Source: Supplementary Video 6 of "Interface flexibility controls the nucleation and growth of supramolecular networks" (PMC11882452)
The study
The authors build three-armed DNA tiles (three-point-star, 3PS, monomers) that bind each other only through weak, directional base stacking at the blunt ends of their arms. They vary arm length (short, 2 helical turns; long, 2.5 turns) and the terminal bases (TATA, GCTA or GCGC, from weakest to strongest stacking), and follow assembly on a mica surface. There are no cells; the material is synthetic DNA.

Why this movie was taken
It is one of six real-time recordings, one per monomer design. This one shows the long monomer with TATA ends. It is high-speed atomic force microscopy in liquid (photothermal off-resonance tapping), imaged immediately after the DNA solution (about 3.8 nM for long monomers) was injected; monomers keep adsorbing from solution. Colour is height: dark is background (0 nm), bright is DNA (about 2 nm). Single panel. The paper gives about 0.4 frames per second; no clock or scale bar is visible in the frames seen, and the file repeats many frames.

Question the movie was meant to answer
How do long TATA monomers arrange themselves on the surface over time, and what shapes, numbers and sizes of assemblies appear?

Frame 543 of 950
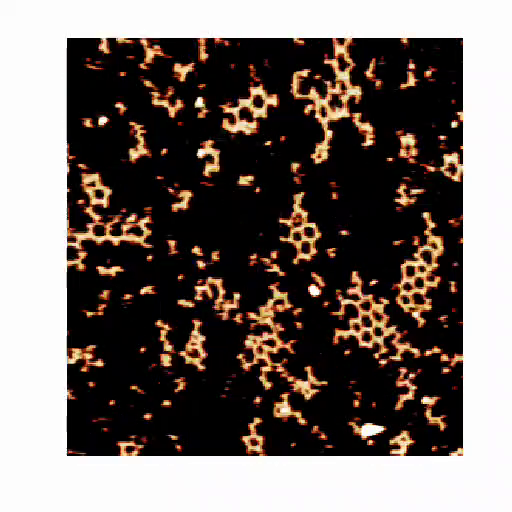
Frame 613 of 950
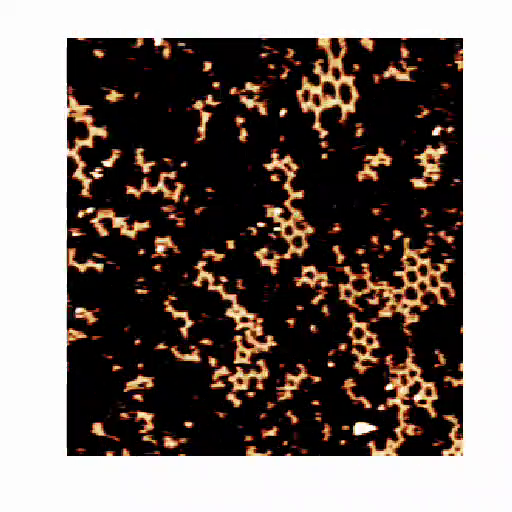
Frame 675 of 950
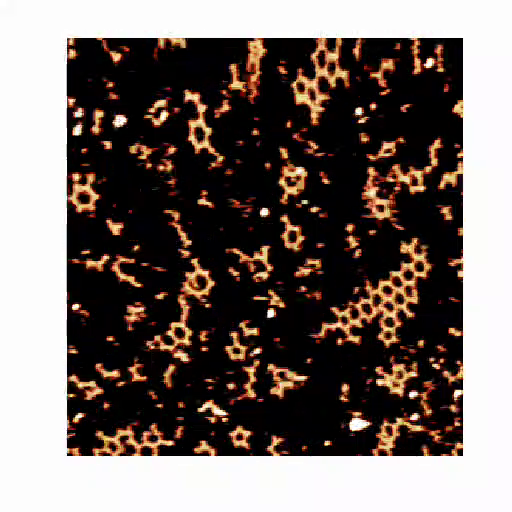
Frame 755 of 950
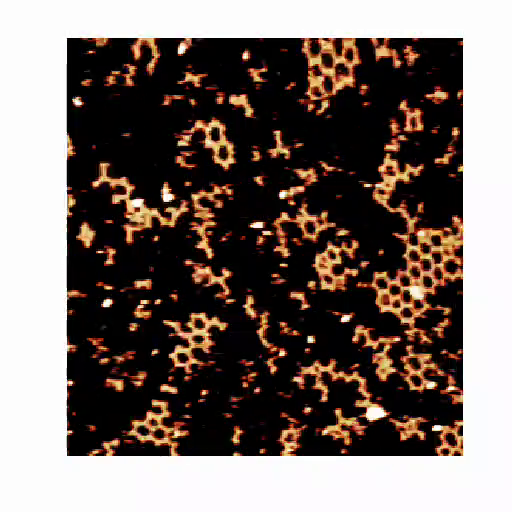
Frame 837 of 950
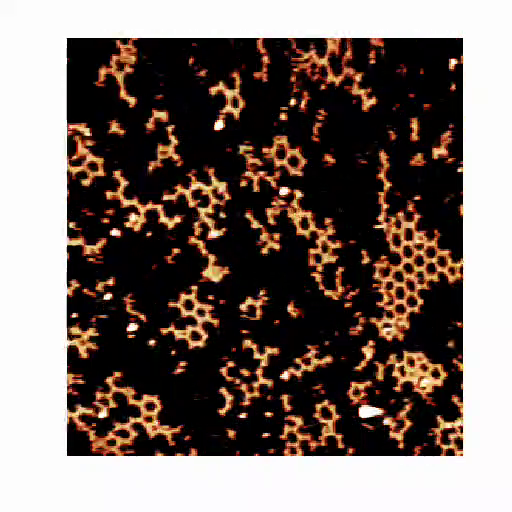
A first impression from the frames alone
Two compact islands merge into one aligned honeycomb, which grows while total DNA cover is nearly flat. The frames show two patches at 613 joined by a ragged bridge. They separate and crowd at 623-651, form one diagonal island with continuous rows of hexagons by 675, and become a block approaching twenty rings by about 759. My notes put total cover near 16 per cent for most of this rise, so the growth probably gathers tiles already on the mica. Inference: weak stacking lets a mismatched junction open and re-stack until no visible grain boundary remains, a tile-scale version of grain coalescence with annealing. Whole-patch rotation or sliding, local adsorption and field movement are alternatives.

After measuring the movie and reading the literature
DNA tile islands join, split and rejoin
In one recording, two small honeycomb islands of DNA tiles that had already come nearly into line joined and came apart several times before one large honeycomb grew in their place.

This is one event in one movie. The tests that would show its cause could not be run: tiles are unlabelled, free tiles were never rinsed away, and the paper's other movies gave one usable neighbouring pair of ordered islands in all.

Two honeycomb patches do become one larger block, but the sequence differs from the first reading. The patches are present from at least frame 543. I located ring centres, corrected the image stretch from the lattice, and measured each patch's direction. Of the right patch's six clean frames in 543-569, five lie at -14 to -20 degrees and one at +20. All 14 clean frames of 18 in 575-609 lie within two degrees of zero. The left patch mostly stays between -1 and -9. Where both are clean, the mismatch is 14-26 degrees in 3 of 3 frames before 575 and 0-10 in 5 of 5 after. So the patches were nearly aligned before 613, where the finding begins. That meets the reader's own refutation condition for annealing at this junction.

Earlier, thin bridges form at 547-551 and 567 and do not last. The right patch becomes an irregular strip, then a compact island at 575. Whether contact caused this is untested. Each patch has only a few rings, agreement within ten degrees would arise by chance about one time in three, and the left patch had also changed direction before 537.

From 643 the junction joins and reopens several times; a strict test finds a shared-ring link in 12 of 70 kept frames. The left patch dwindles to one to three rings while the right grows, so the block is mainly the right part enlarged. The largest ring cluster is flat near 5-6 until about 660, then reaches 13 by 701-719 and 17 by 761-779. Total cover is nearly flat from 601 to 739, with a gain in the right box and a loss elsewhere. Tiles may have gathered locally, but exchange with solution would look the same. A field shift and contrast change near 755 make the last step unreliable.

The source paper states that long-tile islands coalesce and that polygons are continually made and broken, but its text, Fig. 3 and Supplementary Figs 12 and 19-21 measure no lattice direction or single merger. Fusion of blunt-ended DNA lattices with repeated joining and leaving at the boundary was filmed in 2015 on a lipid bilayer (PMC4560778). What remains is a smaller tile, on mica, with angles measured before contact: a new case of a known kind.

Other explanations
(a) Annealing of a mismatched boundary at 613-675 (first reader): the patches were within 0-10 degrees in 5 of 5 jointly clean frames before 613, which meets the reader's own refutation condition; about 10 per cent. A looser form, mismatch removed by break-up and restacking at 569-575, remains open.
(b) Edge growth of the right patch, left patch incidental: supported by the left patch shrinking and by the largest cluster rising only after about 661; about 45 per cent as the main source of final size; compatible with the best explanation.
(c) Net adsorption: total cover does not rise over 601-739, and the rest of the field loses about 1,200 px against 750 px gained in the box (inferred). Balanced adsorption and desorption is not excluded.
(d) Field drift: about 10 px left over 601-740, under one ring pitch, then a 20 px jump near 755. Rings may enter at the right edge; it does not explain the angle change at one place while the left patch keeps its angle.
(e) A direction imposed by mica or scanning: other regions show different pair-angle peaks, against a single locked direction; a weak test because the top of the field is stretched.
(f) Dragging by the tip: not tested.

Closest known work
Nearest: PMC4560778 (Suzuki 2015, passages opened). Blunt-ended cross-shaped DNA origami on a lipid bilayer by HS-AFM; three lattices become one by reorganization-coupled connection, with monomers and small oligomers repeatedly joining and leaving at the gaps to give matched boundaries. Same: stacking-driven fusion, reversible contacts, one final lattice. Differs: square origami lattice on a bilayer; they report that small patches stayed disordered on bare mica. Left as new: the same kind of behaviour in a small three-armed tile on mica, with lattice angles before contact, n = 1.
PMC9268156 (review, passages opened): rearrangement at the boundary of adjacent lattices gives a larger lattice of uniform orientation.
PMC12058615 (one passage opened): hexagonal DNA origami lattices on mica, with defects at grain boundaries that may persist for very long times.
PMC13542399 (abstract opening only): misoriented gold nanoparticles coalescing.
PMC11882452 (source): coalescence and polygon reshuffling stated; orientation not measured.

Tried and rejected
Fixed-threshold ring detection failed when contrast dimmed at 741-757; repeated with a per-frame threshold. Right-box ring counts are confounded by the field shift near 755. The near-versus-far misorientation test across movies had too few pairs to support or refute anything. The long GCTA ring fit gave a wrong pitch. A single clean merger was rejected after viewing every kept frame from 621 to 683. My earlier wording, alignment within about six degrees, was narrowed to 0-10 degrees after recounting the jointly clean frames.

